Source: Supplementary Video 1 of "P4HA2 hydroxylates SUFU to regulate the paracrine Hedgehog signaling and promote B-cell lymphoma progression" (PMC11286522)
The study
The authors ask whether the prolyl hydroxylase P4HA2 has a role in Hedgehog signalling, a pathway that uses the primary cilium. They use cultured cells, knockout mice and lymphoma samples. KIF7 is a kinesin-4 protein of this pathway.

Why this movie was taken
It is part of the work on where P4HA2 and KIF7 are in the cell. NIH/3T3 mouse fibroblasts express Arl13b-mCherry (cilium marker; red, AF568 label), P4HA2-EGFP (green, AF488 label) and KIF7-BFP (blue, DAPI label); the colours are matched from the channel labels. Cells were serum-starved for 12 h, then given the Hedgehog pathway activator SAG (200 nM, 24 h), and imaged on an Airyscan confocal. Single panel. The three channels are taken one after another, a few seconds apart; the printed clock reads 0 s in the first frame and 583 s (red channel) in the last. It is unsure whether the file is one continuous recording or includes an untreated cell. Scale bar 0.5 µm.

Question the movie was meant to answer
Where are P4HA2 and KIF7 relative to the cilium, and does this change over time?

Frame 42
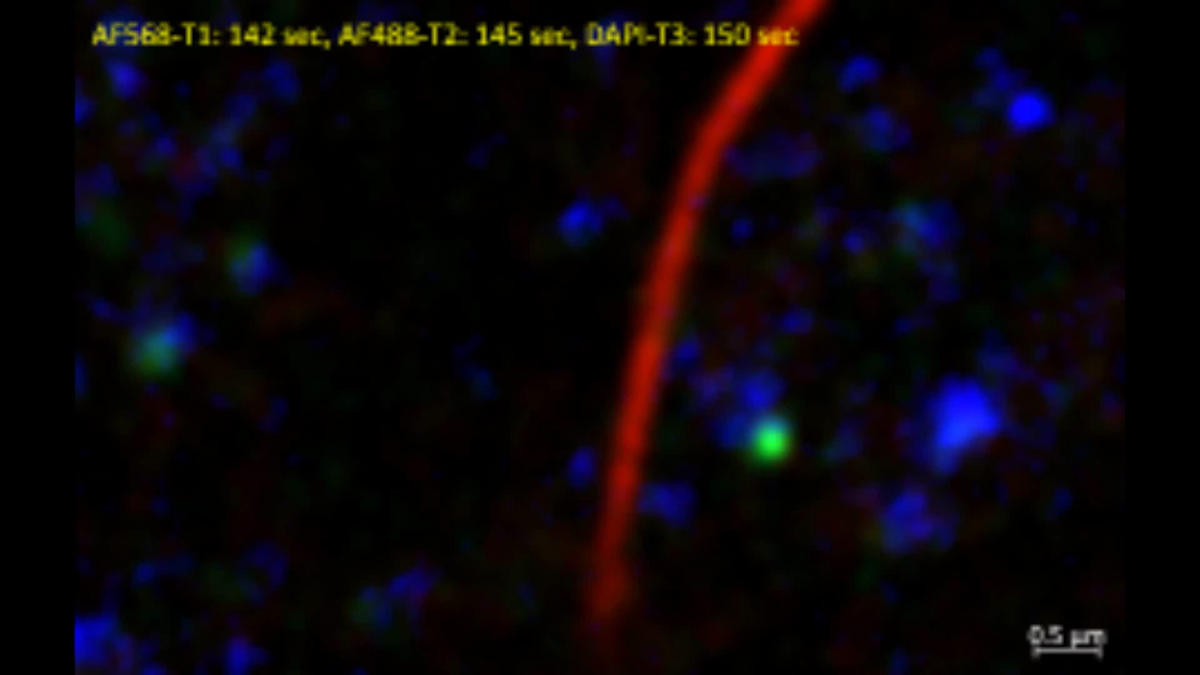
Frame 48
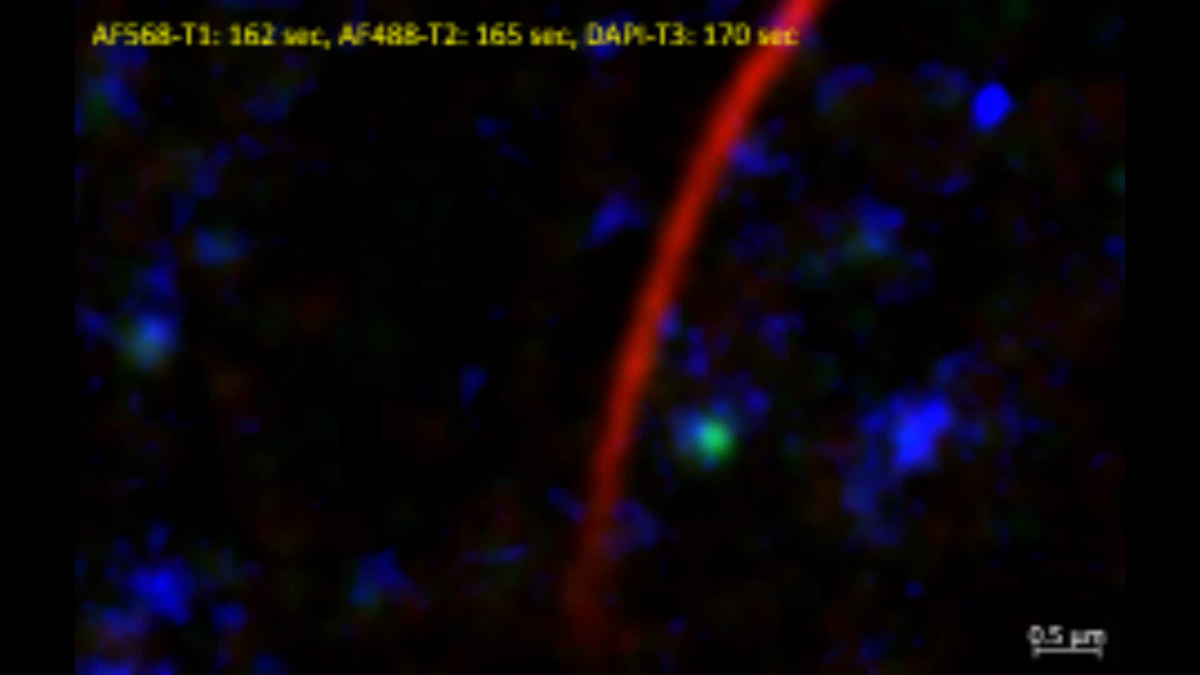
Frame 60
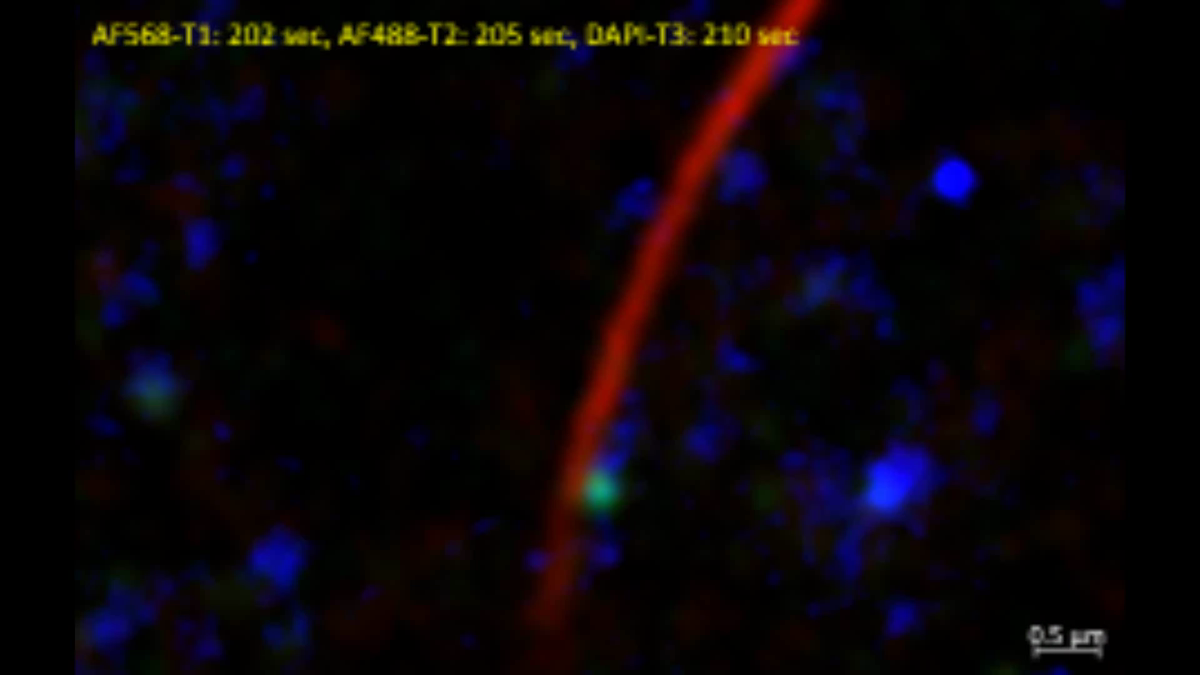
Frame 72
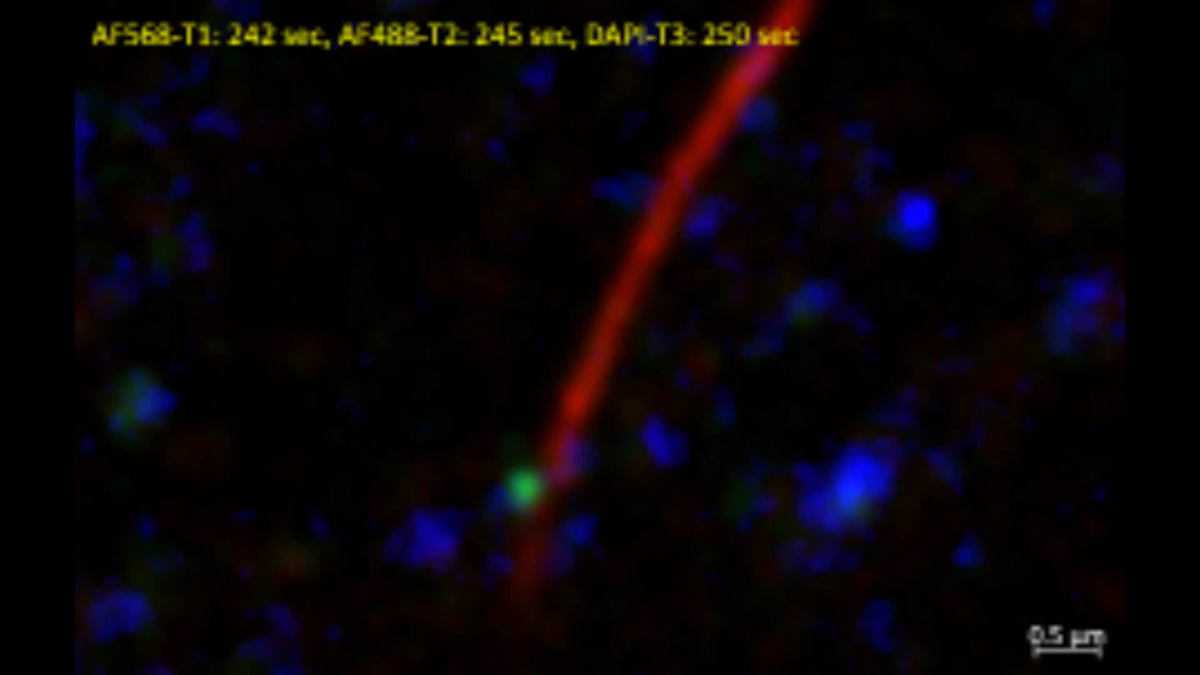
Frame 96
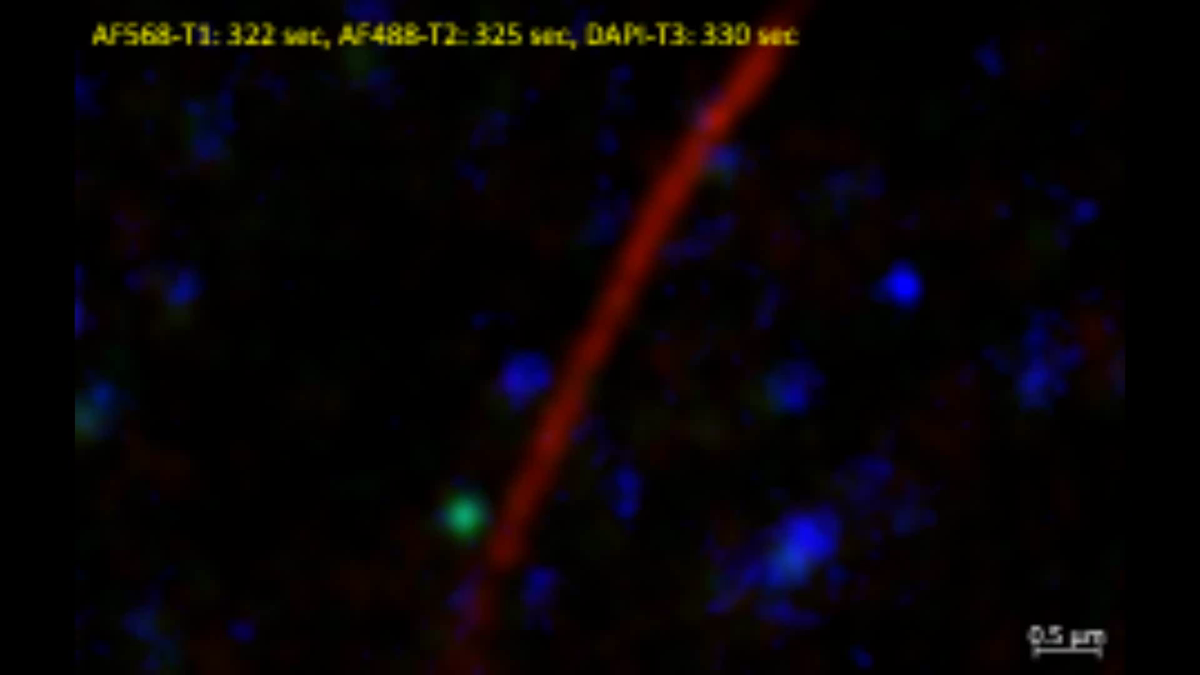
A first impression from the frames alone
A bright KIF7 cluster seems to travel about 3 µm to the cilium against the local drift, then stop beside it. Seen: a bright KIF7 cluster without visible P4HA2 stands far from the shaft at 162 s. Objects in successive positions closer to the shaft at 182, 202, 222, 242 and 262 s can be read as one track of roughly 3 µm in 100 s (by eye). It then stays within about 0.5 µm of the cilium to the end. Over the same time the P4HA2-KIF7 pair on that far side barely moves, and the large KIF7 cluster and the P4HA2 structure move the opposite way. The notes flagged only the 222-242 s step; the earlier positions suggest a longer one-way path. Inference: drift cannot produce movement against itself, so interrupted motor transport, a local counterflow, or capture near the ciliary base or pocket could be acting. The mean speed of about 0.03 µm/s is slow for a continuous motor run. The weak point is identity across 20 s gaps: separate clusters entering focus could mimic a track.

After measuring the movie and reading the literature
Lone KIF7 cluster jumps to cilium, then lingers
In one event in one film of one cell, a bright cluster of the Hedgehog-pathway kinesin KIF7, with no visible P4HA2, moved about 3 µm against the drift of the objects around it and then lay beside the cilium for the rest of the film; what moved it, and whether the cilium held it, were not tested.

KIF7 is a kinesin-4 protein that acts at the primary cilium in Hedgehog signalling. The first reader noticed a KIF7 cluster that seemed to travel to the cilium from the sparse side and stop there. The movement is in the pixels, once, in the only movie. The cause and the meaning of the stop are untested: there is no microtubule label, inhibitor, depth information, faster imaging or control.

The movie has 30 real time points, about 20 s apart. Between 162 and 262 s the cluster moves a net 2.98 µm along a 3.24 µm path. Its gap to the cilium closes from 3.17 to 0.44 µm and stays at 0.16-0.48 µm in all 16 later time points. Motion is uneven: three shorter steps, then two jumps of about 1 µm, so the mean of 0.032 µm/s may hide pauses and runs. All four landmarks move left and down while the cluster moves right and up. The shaft moves about 0.5 µm toward it. Stage or bulk cell drift cannot cause this.

Identity across 20 s gaps is the main doubt. A search of the whole field in any direction, requiring similar brightness at each step, finds one long straight track, and it is this one; shuffled time gives any such track in 0-5% of runs. At the loosest setting its starting position is ambiguous. The least secure link is 247-267 s, when KIF7 on the nearby P4HA2 vesicle also brightens and lies closer; that object has less than half the signal of the arrested cluster.

Intermittent transport on cytoplasmic microtubules fits this path and the published place of KIF7-GFP in fibroblasts, but remains inference. Local flow is less likely because neighbours did not follow, though the local flow could not be mapped. Capture by the cilium is weak: the P4HA2 vesicle and two other KIF7 objects also slow after this time, and closeness in one plane is not contact. The cluster lies away from the faint lower end, so docking at an identified base is not shown.

The source paper says this video shows the P4HA2-KIF7 complex migrating to the cilium. This cluster has no detectable P4HA2 and is not described in the passages, Fig. 3 legend or supplement legends, although Fig. 3A contains a similar body beside a fixed cilium. Delivery of KIF7 to the ciliary base has been proposed; I found no equivalent live KIF7 track.

Verdict: a real single-event observation of an expected kind, with overexpressed protein. It merits a faster 3D repeat and establishes no mechanism.

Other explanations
1) Different clusters entering focus in turn, or a swap in one of the two long jumps: about 15-20%. For: blue images change much between time points (correlation 0.38-0.76); in the 247-267 s step KIF7 on the P4HA2 vesicle also rises (DoG 49 to 94) and that site is nearer (about 100 against 140 px), so nearest-neighbour linking would choose it. Against: that object has 110 thousand units against 277 thousand for the arrested cluster, no other bright source is present, and shuffled time rarely makes such a track.
2) Local counterflow: about 10-15%. Against: a faint neighbour 64 px below goes (300,627), (293,635), (282,617) while the cluster leaves to the right, a weak link; the left pair does not join in. No dense local flow field could be measured.
3) Random or caged motion: about 5-10%. Against: straightness 0.92.
4) General slowing, with an incidental rest beside the shaft: now the favoured reading of the stop, since 3 of 3 other objects with a usable late track that were compared also slow, except that the left pair does not (0.12 to 0.15 µm; followed only to time point 20).
5) BFP-channel autofluorescence or an overexpression aggregate: not excluded; no untagged control.
6) Stage drift: excluded as the cause, because motion is against it.

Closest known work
Nearest opened: PMC4595342 (passages). Same: KIF7-GFP in fibroblasts on cytoplasmic microtubules, and around the centrosome in lung epithelial cells. Different: immunostained cells in the passages read, no movement, no arrival at a cilium. What is left as new is one live KIF7 track toward a cilium.
PMC11286522 (source; passages opened): same movie and cytoplasm-to-cilium idea, but for the P4HA2-KIF7 complex; the lone cluster and its track are not described.
PMC5808637 (passages opened): proposes Arl3/RP2 deliver KIF7 and KIF17 to the ciliary base; no live KIF7 track in the passages read.
PMC11163138 (passages opened): review of vesicle-assisted cytoplasm-to-cilium transport; other cargos; the KIF7 query gave no passage.
PMC2772020 (abstract only): dynein moving both ways along microtubules in HeLa; no cilium.
PMC6347608 (abstract only): membrane tubules leaving the ciliary pocket; opposite direction, no KIF7.
PMC4293463 and PMC3595297 (abstracts only): pericentriolar satellites; related granule class, no KIF7.

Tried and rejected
Withdrawn: the failed reversed-order search of a check, because that search was one-way and a reversed approach could not be found; the direction-free search finds the track equally in both orders. Withdrawn: that the cluster's slowing is larger than that of other objects in a meaningful way; the retracked P4HA2 vesicle slows too. The difference-of-Gaussian tracking of the P4HA2 vesicle in a check lost the object and is not used; brightest-peak positions in a check replace it. The first detection script printed nothing and was rerun. Frame splicing: repeats are regular, with no irregular jump at 162-282 s. Extending the track before 162 s is possible, (83,635) at 142 s, but the area is crowded and near the border, so it is not claimed. Tethering was not established: late drift is slow and the shaft gap also shrinks, 0.44 to 0.18 µm.

